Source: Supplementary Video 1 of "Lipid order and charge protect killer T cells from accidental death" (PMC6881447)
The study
The authors examine how perforin, the pore-forming protein secreted by killer T cells (cytotoxic T lymphocytes, CTLs), interacts with the plasma membranes of CTLs and of target cells, using cell assays, microscopy and model membranes.

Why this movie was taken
To watch both cell types meet the same perforin in one dish. Live confocal imaging (63x oil lens) of a 1:1 mixture of primary mouse OTI CTLs expressing cherry-tubulin (red) and mouse EL4 lymphoma cells (no red). Hoechst 33342 (blue) marks nuclei of both. Annexin V-Alexa 647 (white), kept in the medium throughout, reports phosphatidylserine it can reach. Recombinant wild-type perforin fused to GFP (green) is added during imaging, at 1:17. Single panel. The printed clock runs from 00:00 to 11:37; it is labelled 'sec' but reads as min:s according to the paper, so about 15 s per frame (46 frames). Scale bar 10 µm.

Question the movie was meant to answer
Where and when does perforin signal appear on each cell type, how does it relate to the annexin V signal, and what happens to the cells?

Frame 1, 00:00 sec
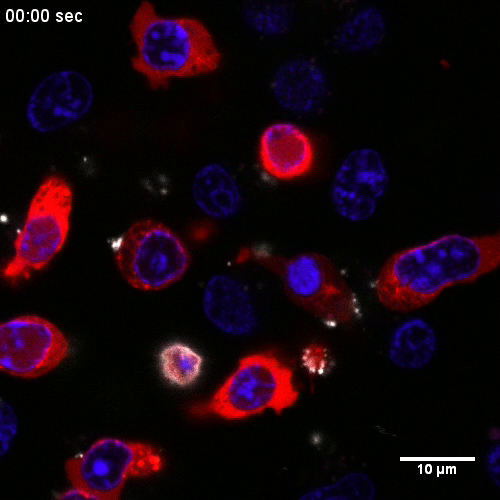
A cytotoxic T cell normally kills by secreting perforin and granzymes into the narrow cleft where it grips its target. Perforin binds membrane lipids in a calcium-dependent way, assembles into pores and lets granzymes in to trigger apoptosis. The CTL's own membrane faces the same cleft, yet CTLs usually survive. Here perforin-GFP will arrive through the medium, so both cell types meet the same protein without depending on directed secretion, and differences in binding or damage should reflect the cells themselves.

Before perforin, most cells of both types look intact. The CTLs fill with cherry-tubulin, several elongated or with protrusions as in polarised, crawling T cells; the EL4 cells show only as Hoechst-stained nuclei, their cytoplasm and membrane unlabelled. No perforin-GFP is detectable. Annexin V leaves EL4 cells largely unmarked but already labels small patches on some CTLs, including one end of an elongated cell, so limited phosphatidylserine exposure, or adhering debris, precedes treatment. One small, shrunken tubulin-positive cell is coated all round and is probably already dying; a nearby speckled tubulin-positive body may be a fragment or a cell cut near its surface. These form the baseline: later annexin V could mean phosphatidylserine flipped outward, or annexin V entering a breached cell and reaching the inner leaflet.

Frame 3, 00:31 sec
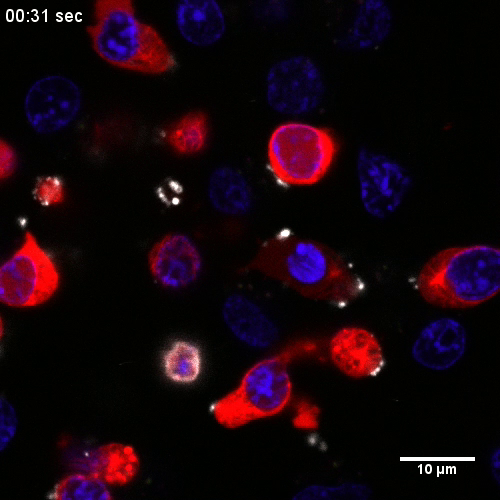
The CTLs are actively crawling and reshaping while still untreated; no perforin-GFP is detectable. Several travel with annexin V at the trailing end: the uppermost CTL advances about 6-7 µm in 31 s, a normal pace for a motile T cell, and the elongated CTL opposite moves away from its own patch. In the latter, cherry-tubulin gathers into a focus between nucleus and rear, probably the centrosome, which commonly sits near the uropod of migrating T cells. So this annexin V probably marks phosphatidylserine, or membrane debris, collected at the uropod of living cells rather than damage, since the rest of their surface stays unlabelled. Patches that come and go partly reflect cells moving through the optical section.

The speckled body now appears as a larger, cherry-tubulin-filled cell with a polar patch, favouring a CTL cut near its surface over a fragment. EL4 cells remain largely annexin V-negative, and the coated, shrunken cell is unchanged.

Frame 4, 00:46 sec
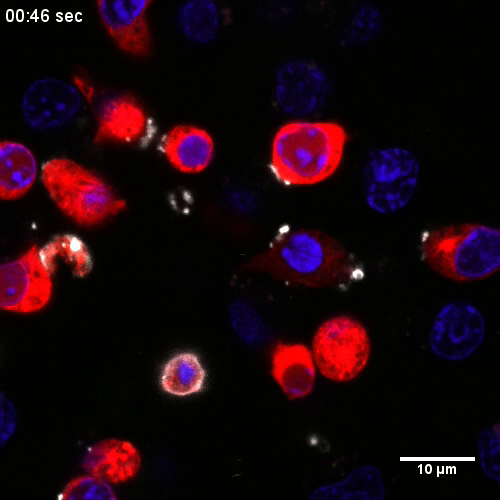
The culture is still in its untreated state: no perforin-GFP is detectable and EL4 cells remain largely free of annexin V. The CTLs keep moving, and the uppermost one has slid further out of the field. Most of the new cell profiles probably reflect a shift in focal plane, since slow EL4 nuclei changed cross-section at the same moment and the large CTL now visible at upper left was already a faint haze.

This section adds support for annexin V gathering at one pole. That CTL carries a patch opposite a thin tubulin-filled process reaching toward an EL4 cell, and the CTL opposite keeps its tubulin focus just inside its patch. The dimmer central CTL, however, has deposits at both ends, so the uropod cannot explain every patch; adherent vesicles or debris are plausible. A tubulin-positive crescent heavily labelled with annexin V is probably another dying cell or fragment, previously out of plane, that predates perforin.

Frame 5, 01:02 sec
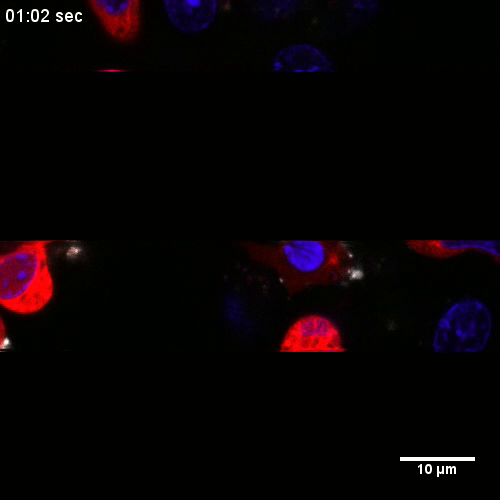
The CTLs are still crawling and reshaping before treatment. No perforin-GFP is clearly detectable, as expected with addition due at 1:17. The blank bands interrupt both cell types along straight scan lines, so they are missing image, probably from handling the dish, and not cell loss.

In the strip that was recorded, the central CTL extends a new tubulin-containing protrusion from its lower side. Its cherry-tubulin focus, probably the centrosome, is back in the section between the nucleus and the annexin V deposit at one end, where it also lay at 00:00 and 00:31. That lasting arrangement matches the other polarised CTLs and suggests that this deposit does sit at the uropod, which partly revises my previous reading; the deposit on the opposite side remains unexplained and falls mostly in the missing region. The rounded CTL below it shows its nucleus more clearly and lies several micrometres away, through migration, disturbance or a focal shift. The visible EL4 cells show no new annexin V labelling, so their untreated baseline holds where it can be checked.

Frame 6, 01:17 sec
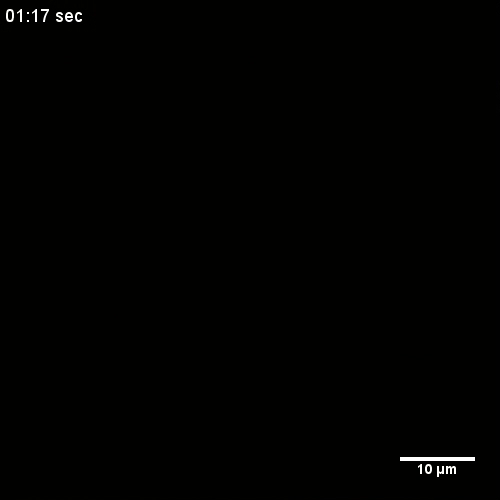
Both cell types should now be meeting perforin for the first time, since perforin-GFP is added at this time point, but the movie records none of their response. Hoechst, cherry-tubulin and annexin V all vanish together across the whole field, which no cell death could do in 15 s, so imaging was almost certainly interrupted for the addition. The lack of perforin-GFP here therefore says nothing about binding.

In other work, perforin binds calcium-dependently to membranes and forms pores within seconds to minutes, so the earliest binding could fall inside this gap, although the protein must first mix through the medium to reach the cells. Adding liquid may also displace loosely attached cells or shift focus. The last complete baseline is 00:46, with only strips at 01:02, so the next image must be compared with cells that may have moved, and pre-existing annexin V patches on CTLs should not be counted as perforin damage.

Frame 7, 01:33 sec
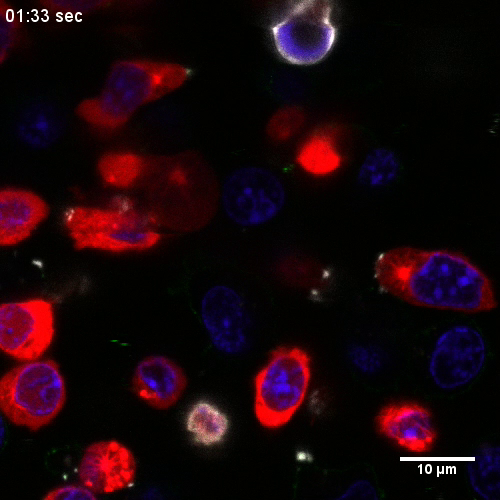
Perforin has reached the cells and is beginning to bind EL4 membranes. Faint, broken rims of perforin-GFP now lie outside several EL4 nuclei, including the central one and those to the lower right and at the bottom edge, tracing plasma membranes that were invisible before. No comparable rim is evident on most CTLs, although their strong cherry-tubulin could hide a very weak signal. Brighter perforin specks between cells are probably aggregates or protein on debris.

The EL4 cells with rims show no new annexin V, so binding is detectable before phosphatidylserine becomes accessible; whether pores have formed is unknown. CTLs remain intact and polarised. Two elongated cells keep a tubulin focus between nucleus and annexin V-marked pole, supporting the uropod reading, and some of these deposits may carry a trace of perforin.

The annexin V-coated cell at the top was probably already dying, perhaps the earlier labelled crescent or a cell moved in during addition, so it is not clear evidence of perforin killing.

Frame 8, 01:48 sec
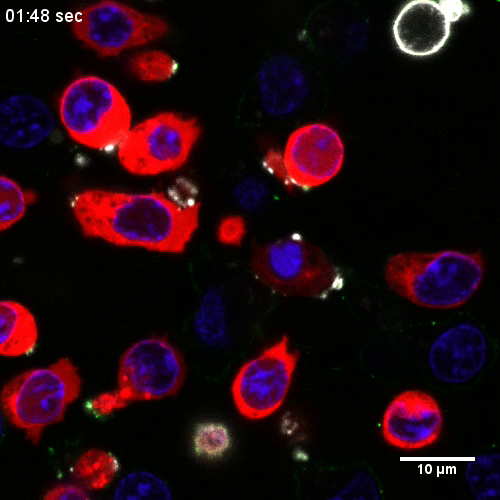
Perforin continues to bind EL4 plasma membranes, while on CTLs it appears only at restricted sites. Faint perforin-GFP outlines surround several annexin V-negative EL4 cells, including one now visible near the top centre, so these cells still show binding without accessible phosphatidylserine. Most CTL contours carry no detectable perforin, although their cherry-tubulin could mask a weak rim.

The exceptions are informative: perforin-GFP lies within the annexin V patch at one CTL's pole and at the tip of a tubulin-filled tail on another. Probably, perforin is captured by exposed phosphatidylserine or adherent membrane there, without spreading over the cell. The shrunken dying cell also carries some perforin now.

The CTLs remain tubulin-filled and polarised. Their abruptly larger profiles, alongside changed EL4 nuclear sections, mainly reflect refocusing, not swelling. The annexin V ring without a nucleus at upper right could be the displaced dying cell, a bleb or another ghost, so it cannot be scored as a perforin kill.

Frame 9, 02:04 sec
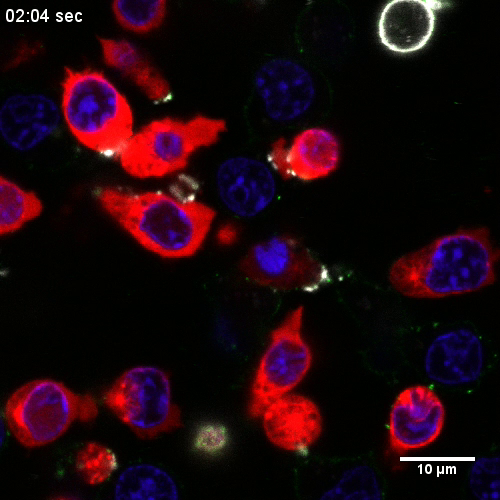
About half a minute into perforin exposure, EL4 cells still hold perforin at their plasma membranes without detectable annexin V labelling, so binding has not yet led to accessible phosphatidylserine. Their outlines remain faint and uneven, with brighter perforin puncta around the EL4 cell at lower right. These could be local clusters or stuck aggregates; they do not by themselves show pores.

The CTLs keep migrating and stay filled with cherry-tubulin, evidence against gross disruption. The right-hand CTL advances about 2 µm with a tubulin focus behind its nucleus but no annexin V there in this section. The same pole carried annexin V at 00:46 and 01:33, before the plane shifted, so its deposit has probably left the section and need not have been lost. Perforin still coincides with annexin V at one end of the small upper CTL, now elongated. The tail that carried perforin is no longer visible, through retraction, detachment or loss from the focal plane.

A rounded CTL now appears beside a perforin- and annexin V-positive deposit that earlier looked like loose debris, so some such material may sit on cells outside the section.

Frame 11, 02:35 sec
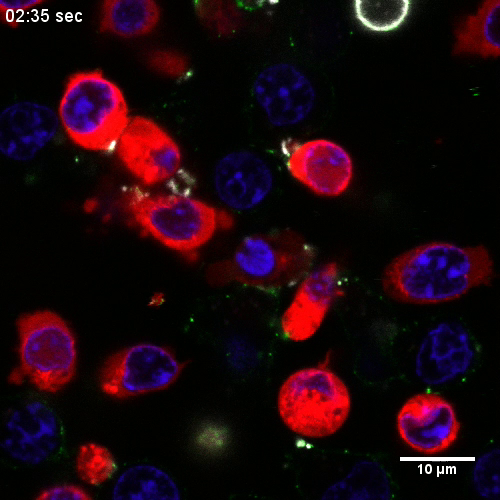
EL4 cells keep accumulating perforin without yet exposing phosphatidylserine. About a minute after addition, their rims remain weak but carry more distinct perforin-GFP puncta, and the EL4 cell now in section at lower left has a perforin arc, all with little or no annexin V. Perforin could be clustering in the membrane, though stuck aggregates would look similar.

CTLs continue to crawl. One pulls free of the rounded CTL and squeezes past the dim central CTL, its nucleus travelling roughly 10 µm in 31 s. Perforin lies at its rear, but beside an EL4 border, so ownership is unclear. The dim CTL extends a protrusion away from its annexin V patch, with the tubulin focus between nucleus and patch, strengthening the uropod reading.

The rounded CTL has separated from the perforin- and annexin V-positive deposit, so that material was at most loosely attached. Tubulin-filled globules beside one CTL could be blebs or sectioned protrusions; they lack obvious perforin. A perforin-rich, weakly tubulin-positive cell entering at the top may be a damaged CTL, but its history is unknown.

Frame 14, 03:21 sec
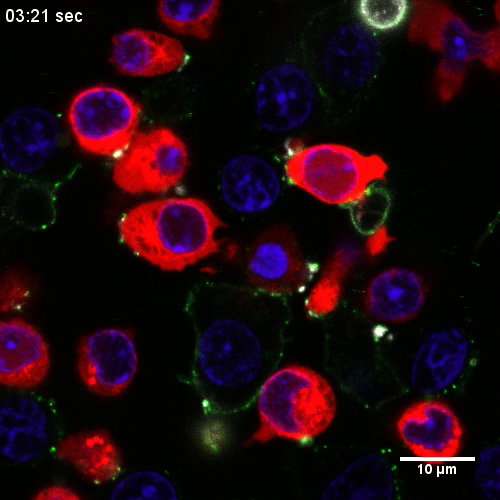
EL4 cells go on loading perforin over most of their surface, while CTLs hold it mainly at restricted sites. The large EL4 cell below the dim CTL now has a nearly continuous, punctate perforin-GFP outline with almost no annexin V. Its nucleus came into focus at the same time, so part of that gain is optical. Two minutes after addition, EL4 nuclei show no obvious collapse.

CTLs stay tubulin-filled and motile. The small CTL moves several micrometres and carries perforin and annexin V along at its rear, so that signal most likely belongs to it, resolving the earlier doubt. The dim CTL's patch gains perforin and brighter annexin V, suggesting preferential capture at these poles, perhaps on exposed phosphatidylserine or adherent debris.

A perforin-ringed, nucleus-free body appears beside the right-hand CTL, which then extends against it; it could be a bleb, ghost or cell cap. The rounded CTL again touches the deposit I called loose, so tethering remains possible.

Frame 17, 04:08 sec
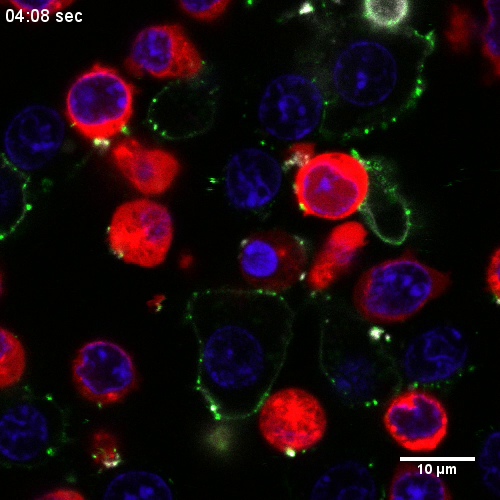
EL4 cells continue to accumulate perforin, still without clear annexin V labelling along their membranes. The upper right EL4 gains bright perforin puncta along its outer edge over successive scans, and a neighbour among the upper CTLs develops a punctate rim. Both cells change cross-section, so focus contributes, but the puncta fit clustering or continued deposition. At nearly three minutes, EL4 nuclei still show no obvious collapse, so binding alone is not causing rapid visible death.

CTLs remain tubulin-filled without continuous perforin rims. Several look rounder, and the right-hand CTL loses its protrusion; retraction or a higher section could explain this, whereas the CTL below it enlarges and extends a process. The perforin-ringed body against the right-hand CTL elongates and brightens where they touch, but its owner remains unclear.

The dim CTL's polar deposit has fallen back while annexin V marks its opposite side, so my earlier perforin "gain" there was probably largely transient or focal.

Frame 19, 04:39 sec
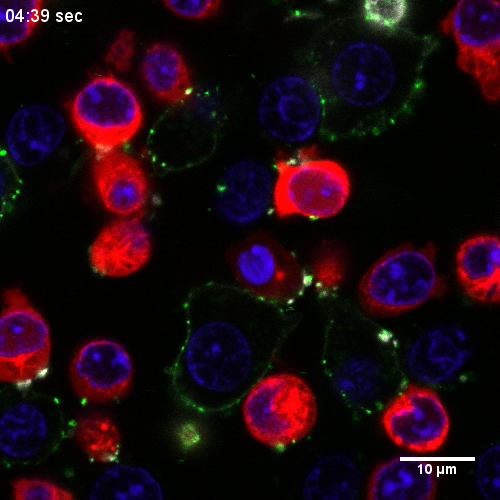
Perforin keeps decorating EL4 membranes without making phosphatidylserine accessible. Nearly three and a half minutes after addition, the outlined EL4 cells still lack annexin V along their rims, and their nuclei have not collapsed. One source of the puncta is now clearer: a perforin particle that was jittering beside the central EL4 comes to lie at its nuclear edge, probably captured by its membrane. So at least some bright spots may be docked aggregates rather than proteins clustering in the membrane.

CTLs still lack continuous perforin rims. Two show radiating tubulin filaments, so their microtubule networks remain organised, arguing against gross damage. The right-hand CTL shifts about 2-3 µm away from the perforin-ringed body, which shrinks to a small ring and vanishes; it could have left the section, detached or retracted. The dim CTL regains perforin and annexin V on its tubulin-focus side, supporting a uropod deposit that moves in and out of focus, though neighbours touch it there.

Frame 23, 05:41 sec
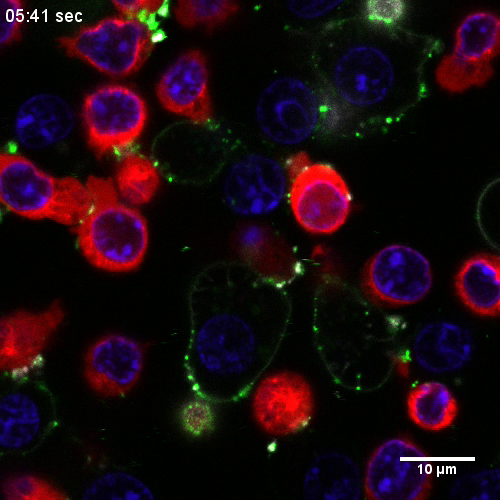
Two EL4 cells begin to change shape about four minutes after perforin arrives. At 05:25 the large central EL4 becomes a smoother oval, and thin strands carrying perforin and weak annexin V run inward from its upper rim; by 05:41 its right-hand neighbour has similar strands. None was visible in either cell at 04:39. They are probably plasma membrane folds or attachments drawn out as water entering through pores lifts the surface from the cytoplasm, though a different section could contribute. The rims still lack strong annexin V and the central nucleus is intact, so membrane failure is not demonstrated. A diffuse annexin V haze persists beside the upper right EL4; this could be early entry into a leaking cell or an out-of-focus bleb. At the far right, a thin, nucleus-free membrane carrying weak perforin and annexin V comes into view, possibly a ballooned membrane, with no visible parent cell.

CTLs remain tubulin-filled and active. One arrives from the left and presses a broad process against another, where perforin and annexin V puncta mark the contact, as they do between the CTLs above. That fits restricted capture at poles or contacts, though which CTL's membrane holds it is unclear.

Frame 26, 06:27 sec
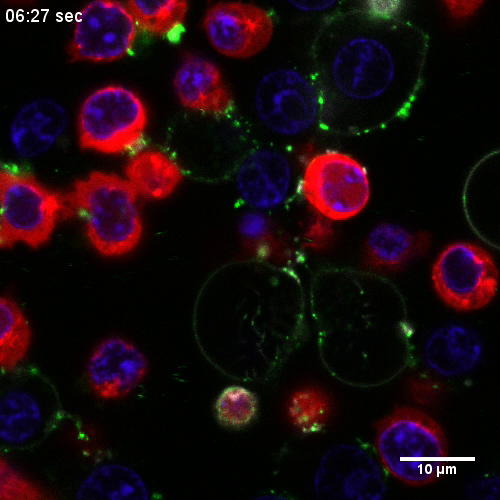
Two neighbouring EL4 cells are rounding and probably swelling, as expected if water enters through perforin pores, five minutes after addition. The large central one changes from an oval to a broad, smooth balloon about 15 µm across; its neighbour grows steadily by about 2 µm. The central nucleus blurs, then disappears, and its basal perforin puncta go with it, which fits a section leaving the nucleus better than nuclear destruction, so focus accounts for part of the change. One side of the central cell is now clear, while granular cytoplasm and many perforin- and annexin V-bearing strands crowd the other. This suggests that the membrane is ballooning away from the cytoplasm on one side and stretching folds as it goes. Strong annexin V labelling is still absent from most of each rim.

The annexin V haze beside the upper right EL4 fades while its perforin rim strengthens, so my suggestion of early leakage there now looks less likely.

A shrunken, tubulin-positive body below the central EL4 proves to be a nucleated cell coated all round with perforin and annexin V. A blurred spot at this place leads back to the coated cell present at 00:00, so it was probably dying before perforin, which then collected on it. Most CTLs retain tubulin and keep moving without continuous perforin rims.

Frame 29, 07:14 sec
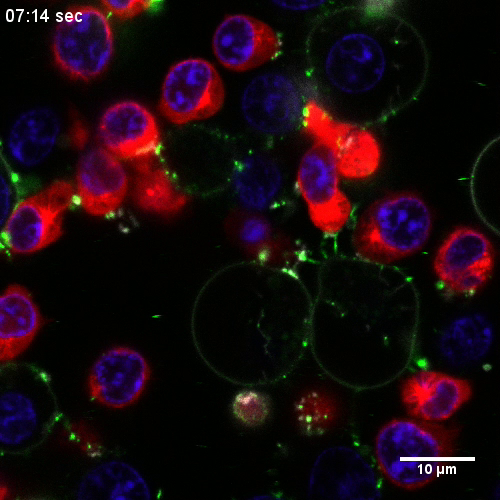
The two ballooning EL4 cells are still swelling, probably because perforin pores let ions and water in faster than the cells can correct their volume. Each widens by about 1.5 µm in 47 s, and they now press together. Focus could contribute, but the steady growth supports real swelling. The expansion is lopsided: in the right-hand cell perforin puncta now mark the border between granular cytoplasm on one side and a clear, enlarging space on the other, and the left cell keeps its clear side. The plasma membrane is probably lifting into one large bleb, with puncta left along the cytoplasm's edge. Their thin perforin rims carry only weak annexin V, so enlargement precedes wholesale annexin V staining here. The upper right EL4 also becomes smoother and slightly wider, with an intact nucleus, and may be following.

CTLs exposed to the same medium still migrate without swelling. One emerges from beneath the bright central CTL and elongates, while a tubulin-filled process reaches the perforin puncta beside the upper right EL4. Perforin-bearing strands link the lower CTL tip toward a swollen EL4; these may be retraction fibres or membrane tethers.

The annexin V haze near the upper right EL4 has returned, so its earlier fading was weak evidence against leakage; its source remains unresolved.

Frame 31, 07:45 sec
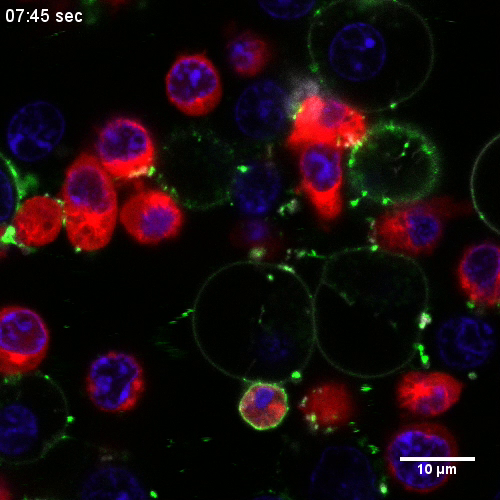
The ballooning EL4 cells are now swelling unevenly, as expected if water entry through perforin pores slows at different times in each cell. The right-hand cell of the central pair widens by about another 1 µm, the left one hardly changes, and the upper right EL4 grows slightly around an intact nucleus. A dim nucleus reappears inside the left cell, on the cytoplasmic side and away from the clear space, supporting my view that it had left the section and was not destroyed. Annexin V remains weak along these rims, but relative to perforin it has roughly doubled on the upper right EL4 since 04:08, so a little phosphatidylserine is becoming accessible.

Beside the bright central CTLs, a tubulin-free body with no clear nucleus in this plane appears first as a perforin-speckled cap, then as a densely decorated ring with internal strands. It is probably another EL4 or large bleb expanding or moving into the plane; its parentage is unproven.

Most CTLs keep tubulin and reshape without swelling; perforin lines one CTL-CTL contact but does not encircle either cell. The exception is the dying CTL, annexin V-coated since before perforin: perforin now sharply outlines it around a compact nucleus, although a more central section explains part of its larger profile.

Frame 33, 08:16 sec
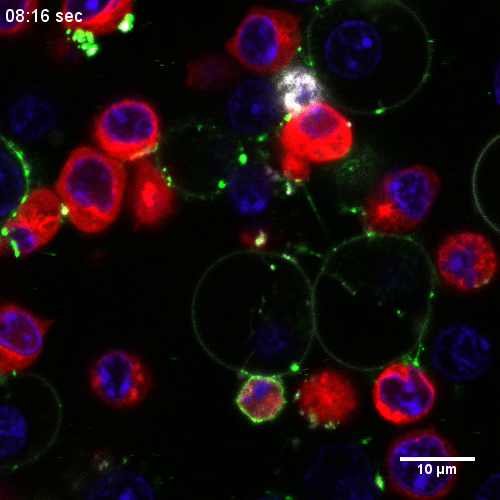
Annexin V has reached the inside of one cell beside the upper right EL4. The persistent haze sharpens within 15 s into dense, patchy label around a compact nucleus, most likely because annexin V is binding internal membranes of a breached cell. The haze was there for minutes, so the cell may simply have moved into the section. It lacks tubulin, fitting an EL4 or a CTL that lost its contents, so it is not a proven perforin kill.

The right-hand swollen EL4 widens by nearly 1 µm more, while its partner and the upper right EL4 hold steady, still without strong annexin V.

CTLs keep tubulin and keep moving. One slides against the swollen EL4, its nucleus notched toward the contact; another arrives with perforin- and annexin V-rich globules on one side only, again local capture. A perforin-bearing strand below a retracting CTL tail is probably a retraction fibre.

The perforin-speckled ring has receded through a cap to haze, so my "expanding" reading now looks less likely than movement through the section.

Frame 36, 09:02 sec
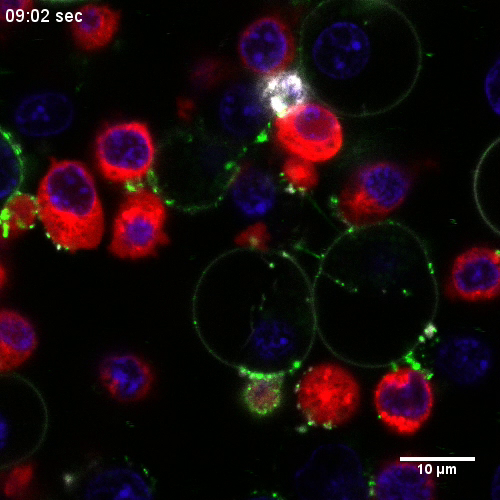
About 7¾ minutes into exposure, swelling is slowing unevenly. The right-hand swollen EL4 is still enlarging, mostly in height (about 1 µm), while its partner and the upper right EL4 have levelled off. Their rims carry weak, slowly rising annexin V around visible nuclei, so gross swelling still precedes wholesale labelling. The nuclei sit well to one side, as the clear part of each cell takes up most of the gain.

The CTLs show how perforin stays local. One backs out from a three-cell cluster by about 4 µm, its tubulin focus between the nucleus and the contact it is leaving. The perforin- and annexin V-positive line there shortens and clumps in the opening gap instead of spreading over either cell, probably gathered at the trailing pole or left as membrane remnants. The largest CTL elongates with a few such puncta at one tip.

Perforin also thickens where the notched CTL meets the swollen EL4; which membrane holds it is unclear. The dying CTL's sudden blurring probably reflects focus. The annexin V-filled cell persists, and the speckled ring beside it stays a haze. Beside the upper CTLs, a smaller perforin-outlined EL4 sharpens along its lower edge and shows a faint nucleus, through focus, early rounding or both.

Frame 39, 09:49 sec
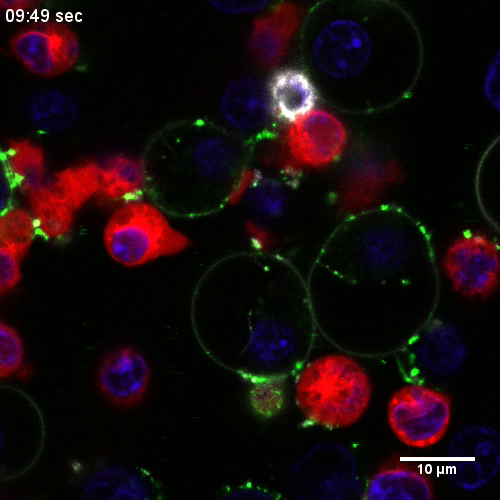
CTLs are still polarising and crawling more than eight minutes into perforin exposure. The CTL above the gap left in the cluster probably drives the most striking change: a broad, branching front spreads away from its nucleus and over the largest CTL within 15 s, although the two overlap and their border is hard to place. Its perforin- and annexin V-rich clump stays at the opposite side, near the cell that left. The largest CTL keeps its own puncta at one pole as it slips partly out of the section. Both fit a uropod location. The CTL that left the cluster rounds up, then extends a pointed process.

The notched CTL retreats about 3 µm from the swollen EL4, and the perforin at their contact draws out into strands across the gap, probably membrane tethers or retraction fibres. It does not spread around the CTL.

The right-hand swollen EL4 widens by nearly 1 µm, while its partner and the upper right EL4 hold steady. A fourth EL4, beside the upper CTLs and perforin-outlined since 04:08, is now rounding: its profile grows from about 11 to 13 µm as its nucleus comes into view, so focus contributes. Strong annexin V labelling remains confined to the already breached cell, now sharply sectioned around its compact nucleus.

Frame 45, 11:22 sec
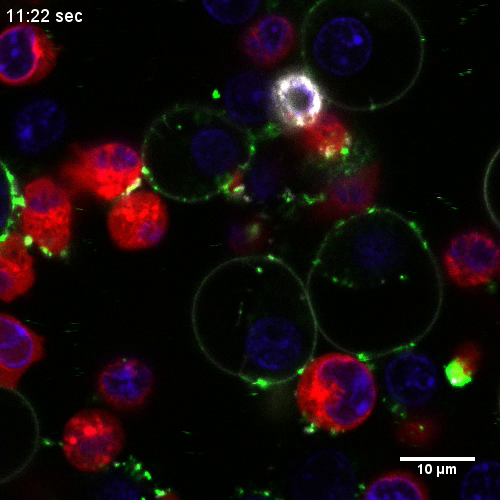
The swollen EL4 cells have nearly stopped enlarging ten minutes after perforin addition. The right-hand cell of the central pair gains only about 0.5 µm, the fourth EL4, beside the upper CTLs, stays near 13 µm, and the others hold their size. Perhaps ions and water are approaching balance across leaky membranes. Their nuclei persist off-centre and their rims carry only weak annexin V, so swelling has not yet led to the wholesale labelling seen in the breached cell.

The CTLs keep remodelling without swelling. The CTL beside the fourth EL4 withdraws its broad front within 15 s, rounds up, then extends again away from its perforin- and annexin V-positive deposit. That deposit forms a line where this cell again touches the CTL below, so contact could hold it there as well as a uropod. The largest CTL returns to the section as a separate cell with its own puncta still at the same pole, where it does not meet that pair, which favours a uropod for this one. The lower CTL loses its pointed process and shows bright tubulin clumps, of unclear meaning, but no perforin rim.

A small, densely perforin-loaded body with a tubulin-positive tail enters at the right. It may be a CTL pole or a dying fragment, so it is not evidence of a new kill.

